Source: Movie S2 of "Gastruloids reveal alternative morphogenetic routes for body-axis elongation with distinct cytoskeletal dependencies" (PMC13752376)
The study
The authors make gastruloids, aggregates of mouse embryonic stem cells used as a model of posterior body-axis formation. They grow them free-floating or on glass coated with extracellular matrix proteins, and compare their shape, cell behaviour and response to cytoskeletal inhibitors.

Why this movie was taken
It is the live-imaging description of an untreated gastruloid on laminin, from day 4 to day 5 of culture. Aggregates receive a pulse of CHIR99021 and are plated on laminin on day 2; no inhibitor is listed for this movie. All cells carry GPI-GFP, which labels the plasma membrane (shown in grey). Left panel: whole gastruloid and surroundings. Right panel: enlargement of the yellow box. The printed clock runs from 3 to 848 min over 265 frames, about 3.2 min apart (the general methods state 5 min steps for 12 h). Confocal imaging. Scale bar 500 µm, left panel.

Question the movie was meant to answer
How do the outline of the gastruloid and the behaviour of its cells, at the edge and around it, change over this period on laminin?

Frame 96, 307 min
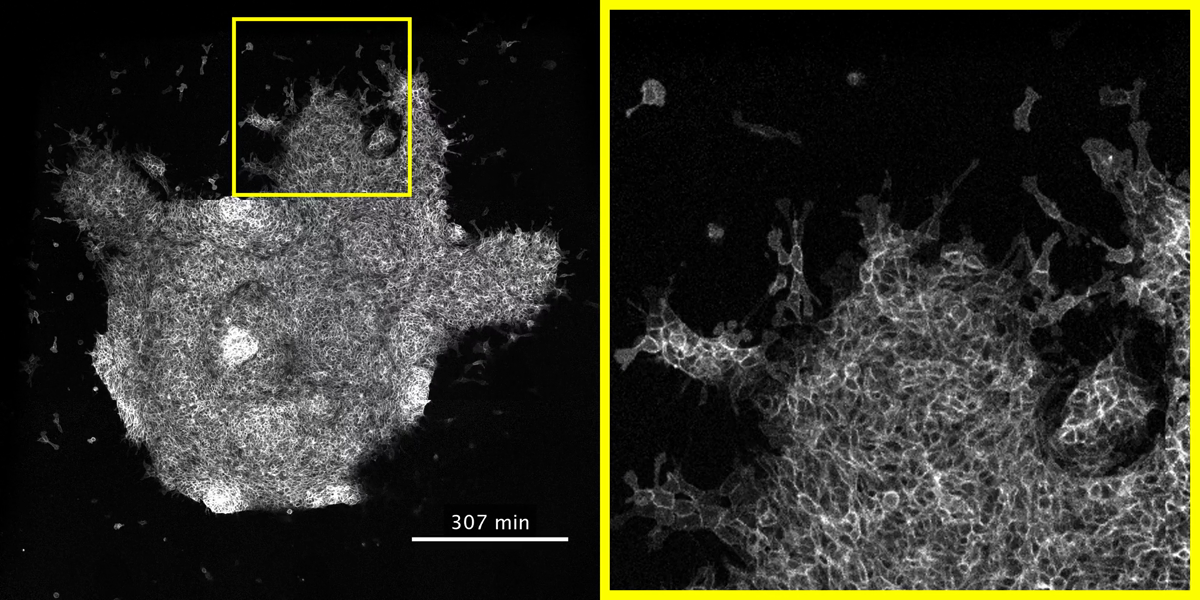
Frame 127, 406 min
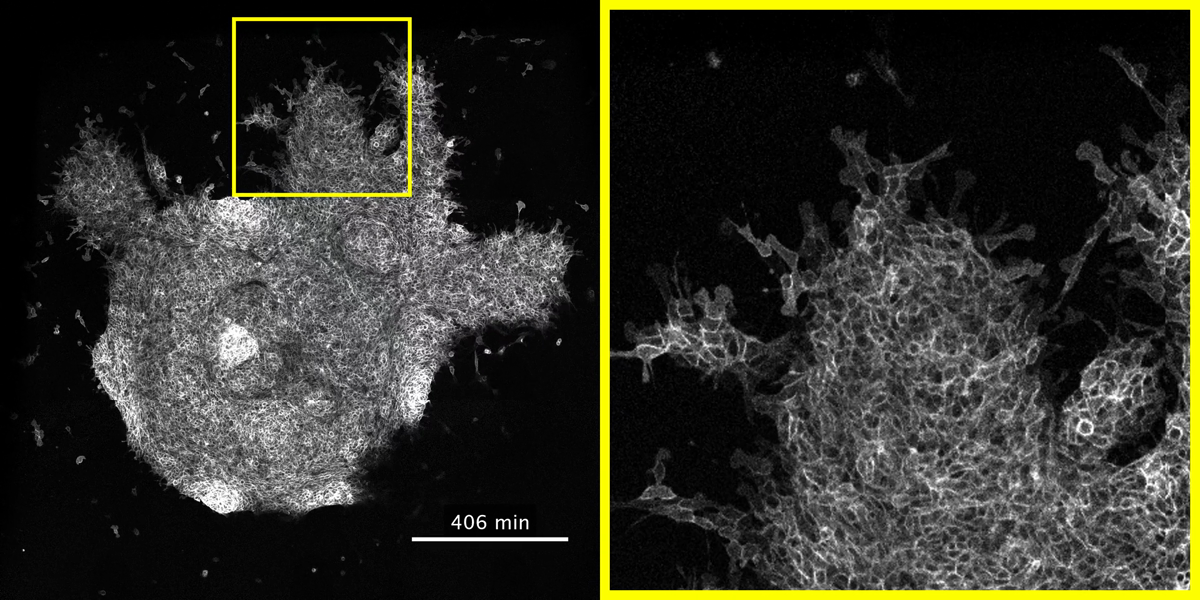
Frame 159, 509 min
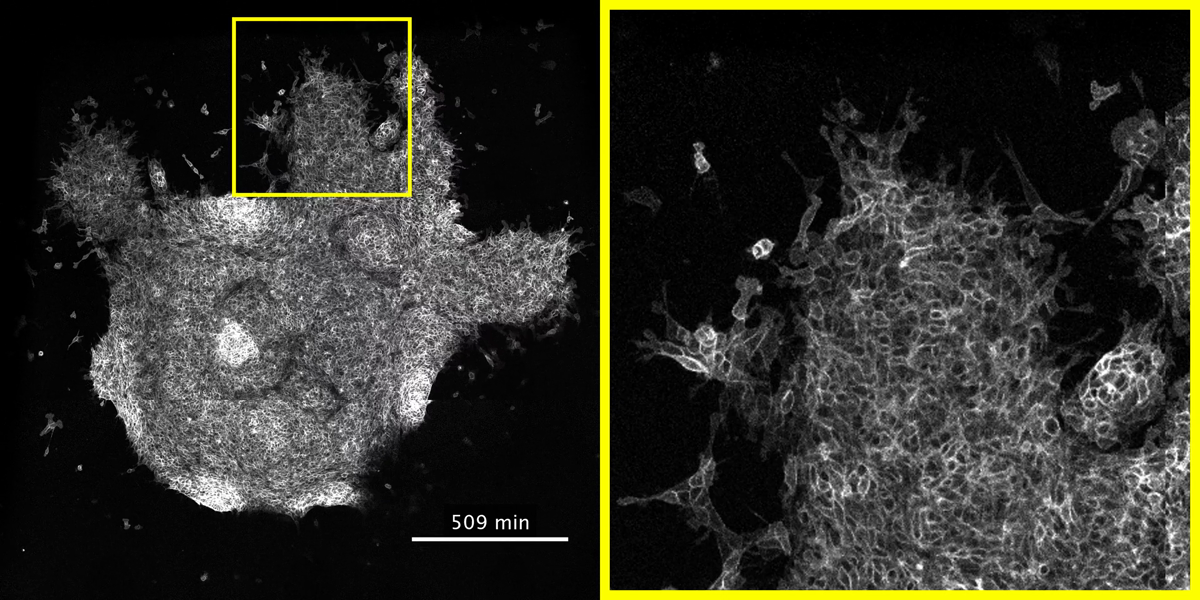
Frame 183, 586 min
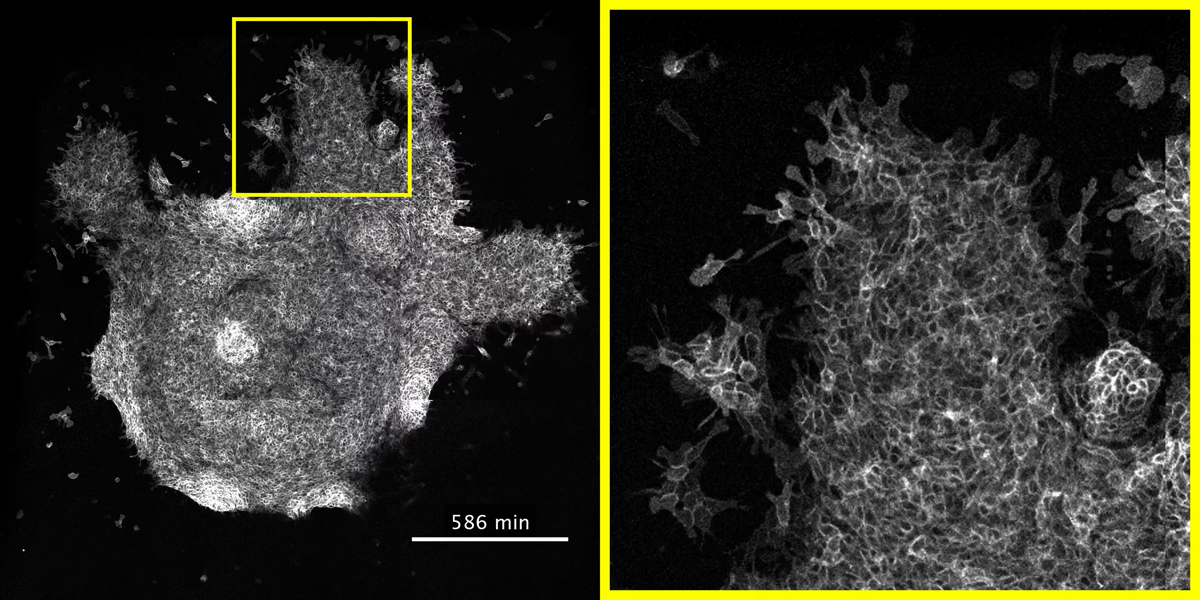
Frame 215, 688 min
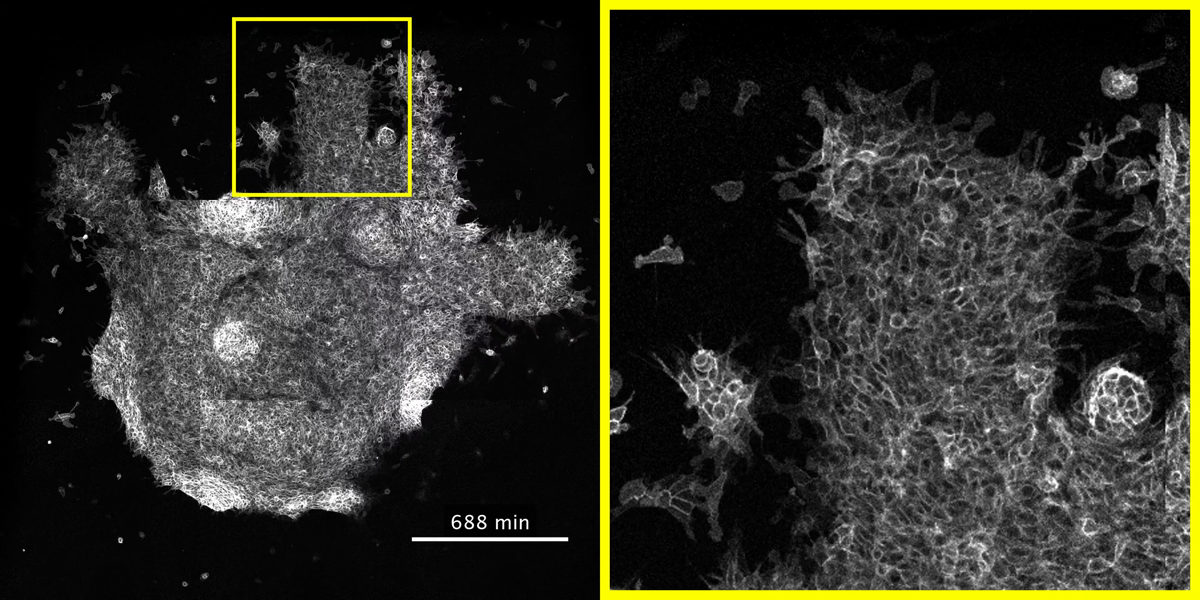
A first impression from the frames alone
Cells may be left behind by a withdrawing flank rather than escaping from an advancing front. Frames: while the lobe lengthens, this flank draws in and a gap opens. The flank cluster and star-shaped group, first linked to the lobe by cells, end up outside it. The clearest detachments in the notes (458, 467-477 and 576 min) are on this side, while cells reaching from the tip or outer corner often return. Knowledge: a tissue that retracts from an adhesive surface can strand well-anchored cells. Inference: some of the scattered cells around laminin gastruloids may come from local dewetting under tissue tension, with no need for outward EMT-like escape. This is testable and would change how scattering is read.

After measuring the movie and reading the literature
One narrowing flank strands one cell group
As one lobe of a mouse gastruloid lengthens and narrows on laminin, its side pulls in and leaves one small star-shaped group of cells outside it, but single cells that come loose are not tied to withdrawing edges and the halo of scattered cells is not explained this way.

Tests that came out against the claim or could not be run come first. If scattered cells were mainly left by retreating edges, detachments should concentrate there. Of 30 tracked detachments, 9 were on the flank, 12 at the tip and 9 in the bay, close to each region's share of outline; the excess at retreating edges was not significant (p=0.10 and 0.23). None of the three events named by the first reader was a cell pulled out of the receding flank: all involved the nearby cluster, and one cell soon rejoined the lobe. Edge withdrawal exceeded the cell's own movement in only 1-3 of 8-9 flank detachments, depending on threshold. Marker staining and myosin reduction cannot be done here, and event maps were not made for other lobes.

What is seen is narrower. The flank near the lobe base recedes about 115 um between frames 31 and 259, with negligible drift. Tissue inside it flows inward, mostly 4-9 um/h, while the lobe streams forward. One of the two groups beside it, the star-shaped group, stays in place; its bridge thins and breaks at about frames 165-190. The box used for its position favours stationarity, but the frames agree. The other group, the flank cluster, was already outside at frame 1, moved inward, and was then separated again after about frame 170.

Some measurements favour the first reader. At the highest threshold more detachments fell on the flank than at the tip, and detachments of at least 16 frames were flank-rich at two of three thresholds, although only 1-2 of 7-8 occurred at retreating edges. Of six long-lived rejoinings, none was on the flank and five were at the tip. This suggests that advancing fronts recapture cells and withdrawing flanks do not, but six events in one lobe are only a lead. Free objects fell from 13 to 3 during withdrawal and later rose to 8-11, so they settle nothing.

No other movie is a measured repeat: CK666 is suggestive by eye, and under SMIFH2 a tip group moves outward.

The source paper, the only paper opened, does not discuss stranding in the text read. SI Fig. S11 shows stream flow without detachment analysis. SI Fig. S6 shows that ROCK inhibition lowers elongation but raises spreading, against contractile dewetting as the main source of the halo. Why this flank narrows remains untested.

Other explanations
1. Active outward migration makes the halo: about 75% for single cells. For: cell displacement exceeds edge displacement in most flank detachments, halo exists beforehand, paper reports EMT markers on laminin. Against: many cells return; at threshold 18 edge and cell shares are nearly equal; no marker in this movie.
2. Active dewetting under myosin tension draws the flank in: about 25% for the flank alone. For: coherent inward flow; 2P-myosin enriched in streams in the paper. Against: the lobe advances meanwhile, so narrowing by forward flow suffices; ROCK inhibition increases spreading. Untested here.
3. The star group holds itself out by its own protrusions and migration: about 15%. For: long outward protrusions; excursions of about 25 px. Against: no net outward displacement.
4. The flank cluster is a different cohesive tissue (E-cadherin patch or somite-like bulge): about 35%. For: compact, bright, separate at frame 1; the paper describes such structures. Against: no marker here.
5. Drift or stitching artefact: under 3%.

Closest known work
The only paper opened is the source, PMC13752376: same movie and halo, attributed to individual migration; what is left is the flank's withdrawal and the one group left outside it.
Seen as search abstracts only, not opened: PMC8786814 (theory: traction against contractility in cohesive monolayers; same class of mechanism, no stranded cells); PMC11285874 (flows in adherent aggregates on micropatterns; not detachment); PMC9184589 (collective detachment at leading edges in breast cancer; advancing front); PMC7479147 (Drosophila germ-cell cluster dispersal by migratory forces; rival mode); PMC5379206 (force balance in HGF-treated MDCK islands; epithelial).
That tissues retracting from adhesive substrates can leave cells behind is established knowledge, not checked in an opened paper; my searches did not return the primary studies. No report on gastruloid flanks was found in seven searches, a limited negative.

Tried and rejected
Detachment against local edge velocity, two windows and three thresholds: no consistent excess at retreat, although counts by side shift with threshold. Bay values are unreliable because a cluster enters and leaves the dense mask (spurious speeds above 100 um/h at f98-102). Component tracks of star and cluster switched between joined and free, so fixed-box centroids were used, which favour stationarity. In Movie S7 the fall of the lobe edge at f103-109 coincides with the group leaving the mask, so only later frames count. Not run: manual tracking of the cells of the star group, event maps in other lobes or movies. Not possible from these files: marker staining, myosin reduction.

